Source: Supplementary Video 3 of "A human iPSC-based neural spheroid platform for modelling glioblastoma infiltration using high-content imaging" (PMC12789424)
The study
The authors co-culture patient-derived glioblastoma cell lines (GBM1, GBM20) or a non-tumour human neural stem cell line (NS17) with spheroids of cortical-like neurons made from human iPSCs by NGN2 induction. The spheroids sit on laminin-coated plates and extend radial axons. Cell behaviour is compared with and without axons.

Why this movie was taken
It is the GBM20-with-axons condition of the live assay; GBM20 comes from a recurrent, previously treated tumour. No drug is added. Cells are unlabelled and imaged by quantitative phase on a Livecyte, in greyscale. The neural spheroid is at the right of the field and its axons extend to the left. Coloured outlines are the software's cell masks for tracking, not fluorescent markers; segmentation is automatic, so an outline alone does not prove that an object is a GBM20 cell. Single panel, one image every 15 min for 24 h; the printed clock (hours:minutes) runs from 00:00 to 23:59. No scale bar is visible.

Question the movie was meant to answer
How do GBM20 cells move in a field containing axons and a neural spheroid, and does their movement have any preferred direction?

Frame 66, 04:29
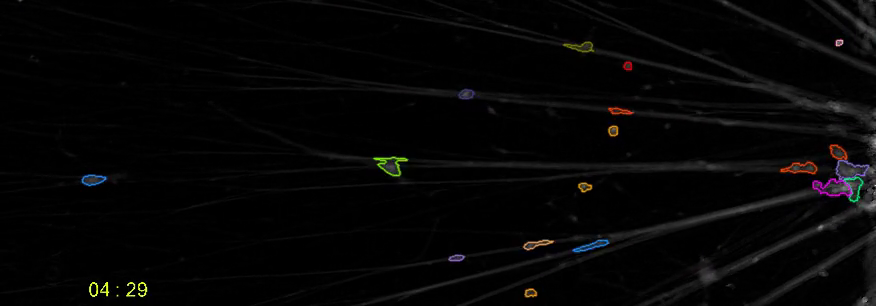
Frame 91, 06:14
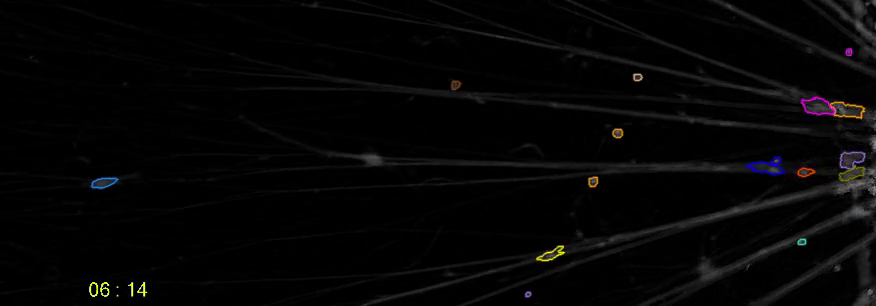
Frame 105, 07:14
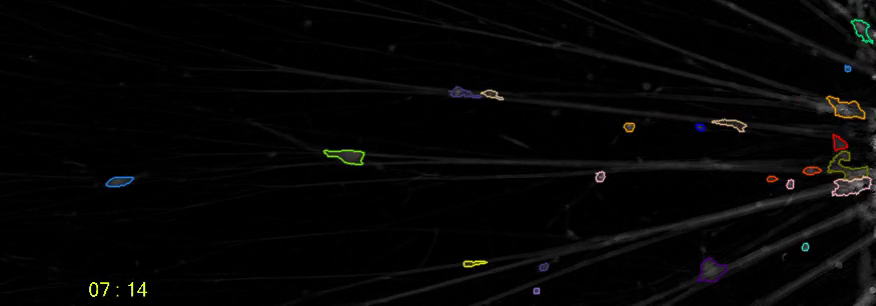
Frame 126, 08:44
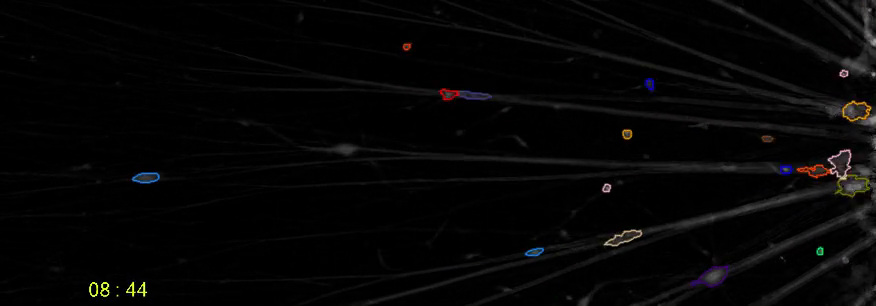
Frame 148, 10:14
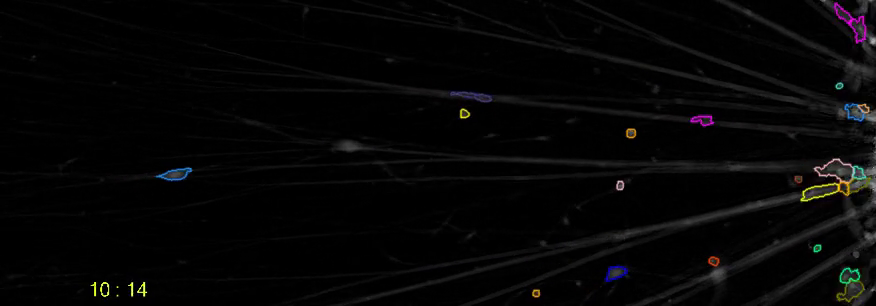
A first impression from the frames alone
The distal cell turns and stalls at the same places on successive passes, so switching sites may be written in the track. Seen: the inward run ending near 10:14 and the one ending near 20:44 turn at almost the same place, within about a quarter of a body length. Each is followed by a quick outward run that stalls at nearly the same second place (about 11:29-13:29 and 21:44-23:59). The outer turn near 16:14-17:14 lies close to the zone where the cell paused around 04:00-06:14. After about 06:00 the cell shuttles over roughly two body lengths, with almost no net gain after about 08:44. My notes favoured an internal polarity switch, but repeated sites suggest local features such as an axon crossing, a change in bundle thickness, a laminin gap or a repulsive axon segment. The inward pass at about 08:44 crosses the stall place without pausing, so any such cue depends on direction or cell state. Inference: three turns in one cell could also coincide by chance.

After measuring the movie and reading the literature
A tumour cell shuttling along moving axons
In one glioblastoma cell, two inward runs ended and two outward runs stalled at nearly the same points in the image, but with only one such pair, a roughly 5% chance match and surroundings that were themselves moving, fixed switching sites are not shown.

What would settle this cannot be done with these images: there is no stain for laminin or axon structure, and no second cell was followed across the same sites. The verdict rests on one cell.

That cell, at the far left of the GBM20 movie, moves toward the spheroid for ten hours, backs away, turns in again at about 16:30, and backs away once more at 20:45, with no net gain after 08:45. The first reader's positions are right in image coordinates. Its two inner turns are at 174.9 and 166.9 px and the two stalls after them at 144.2 and 148.4 px, for a cell about 28 px long. Stage drift is under 3 px. The outer turn matches an earlier pause only loosely, 10-12 px away, and both inward passes cross the stall zone without pausing.

Do places tell the cell to switch? Tracks rebuilt from its own steps, with no memory of place, match both turn and stall in 4-5% of runs. Under a stricter rule, 5.7% of tracks with two turn-then-stall sequences match as well as the real one. The pair was noticed after the fact, so this is borderline. Nor does the test exclude sites: it found only 136 of 300 simulated cells that truly had them.

The surroundings also move. Spots on and near the axons slide by up to a body length, in different directions. From one spot just distal to the cell, the inner turns are 23 px apart, 0.8 of a body length. A match in the image is not a match on an axon, though a cue fixed to the plate remains possible.

That distal spot might matter itself. A process from the cell reaches it in both outward stalls, and it joins the cell outline at the outer turn. On the first pass it brightens as the cell approaches; on the second it does not, and it dims after contact while the cell stays put. It could be the cell's own process tip or debris; I cannot tell, and if it is the cell's own it is not a landmark.

Elsewhere, the one other cell with two same-sided turns, a GBM1 cell, turned 40 px apart.

The paper plots pooled directions and speeds and, in what I read, no reversals. To-and-fro motion of glioma stem cells in corpus callosum and reversals on printed lines are known. What remains is a shuttling cell with a suggestive, unproven coincidence.

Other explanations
1) Local cue on axon or plate, as proposed (about 15%). For: image match of 4-8 px; about 5% by chance. Against: 23 px mismatch relative to the distal spot; 2 of 2 inward passes ignore the stall zone; no structure resolved there. Needed test (staining, other cells) cannot be run.
2) Distal contact: the cell's own process tip or a particle that holds it (about 15%). For: a tapered process reaches the distal spot in 2 of 2 outward stalls, and the spot is joined to the cell outline at the single outer turn. On the first outward run the spot brightens as the cell nears (correlation of spot score with distance -0.64). Against: on the second pass that correlation is 0.02; the spot brightened before the process arrived (16 to 19 at 20:45-21:15) and dimmed (20 to 11) after contact, while the cell stayed stalled. Cell-spot distance ranges over 18-75 px, and no clear thread is seen near 20:30. Identity of the spot is unknown; if it is part of the cell it is not a valid landmark.
3) Self-laid footprint, as in PMC8257581 (about 5%). For: second inner turn is near the edge of visited ground. Against: the outer turn (105) lies inside ground crossed from x=20; the second inward excursion fell short, while that work finds growing excursions.
4) Other, including signals from unseen cells (about 5%).
Stage drift, repeated frames and tracker error are rejected as causes of the image match.

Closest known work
All opened by keyword passages, not in full.
PMC6503361, nearest biologically: glioma stem cells in corpus callosum slices move predominantly one way with a to-and-fro motion, and follow axon bundles in striatum. Differs: no turning positions.
PMC8257581: MDCK cells on one-dimensional fibronectin lines oscillate, reversing at the edge of their own footprint, with growing excursions. Differs: fixed printed lines, epithelial cells.
PMC7153896: MDA-MB-231 cells reverse at microlane ends in about 100 min. Differs: imposed ends.
PMC12789424 (source): pooled directions only.
Left as new: only the position-resolved description of one human glioblastoma cell shuttling on iPSC-derived axons. Site-locked turning on axons was not found in 7 title-and-abstract searches, and is not shown here either.

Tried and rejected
Stage drift as cause of the match (at most 2.7 px). Repeated frames: analysis used the 97 distinct images. One common axon frame: spots move in different directions, so landmark-corrected scatter depends on the landmark. Spot as a follower of the cell: same-time correlation -0.50 on the first pass, +0.73 on the second. Spot brightening as a sign of contact: held on 1 of 2 passes. Cross-movie repetition: only 1 testable cell, negative. Positive control for the chance test: 45% detection, so its result is weak either way.

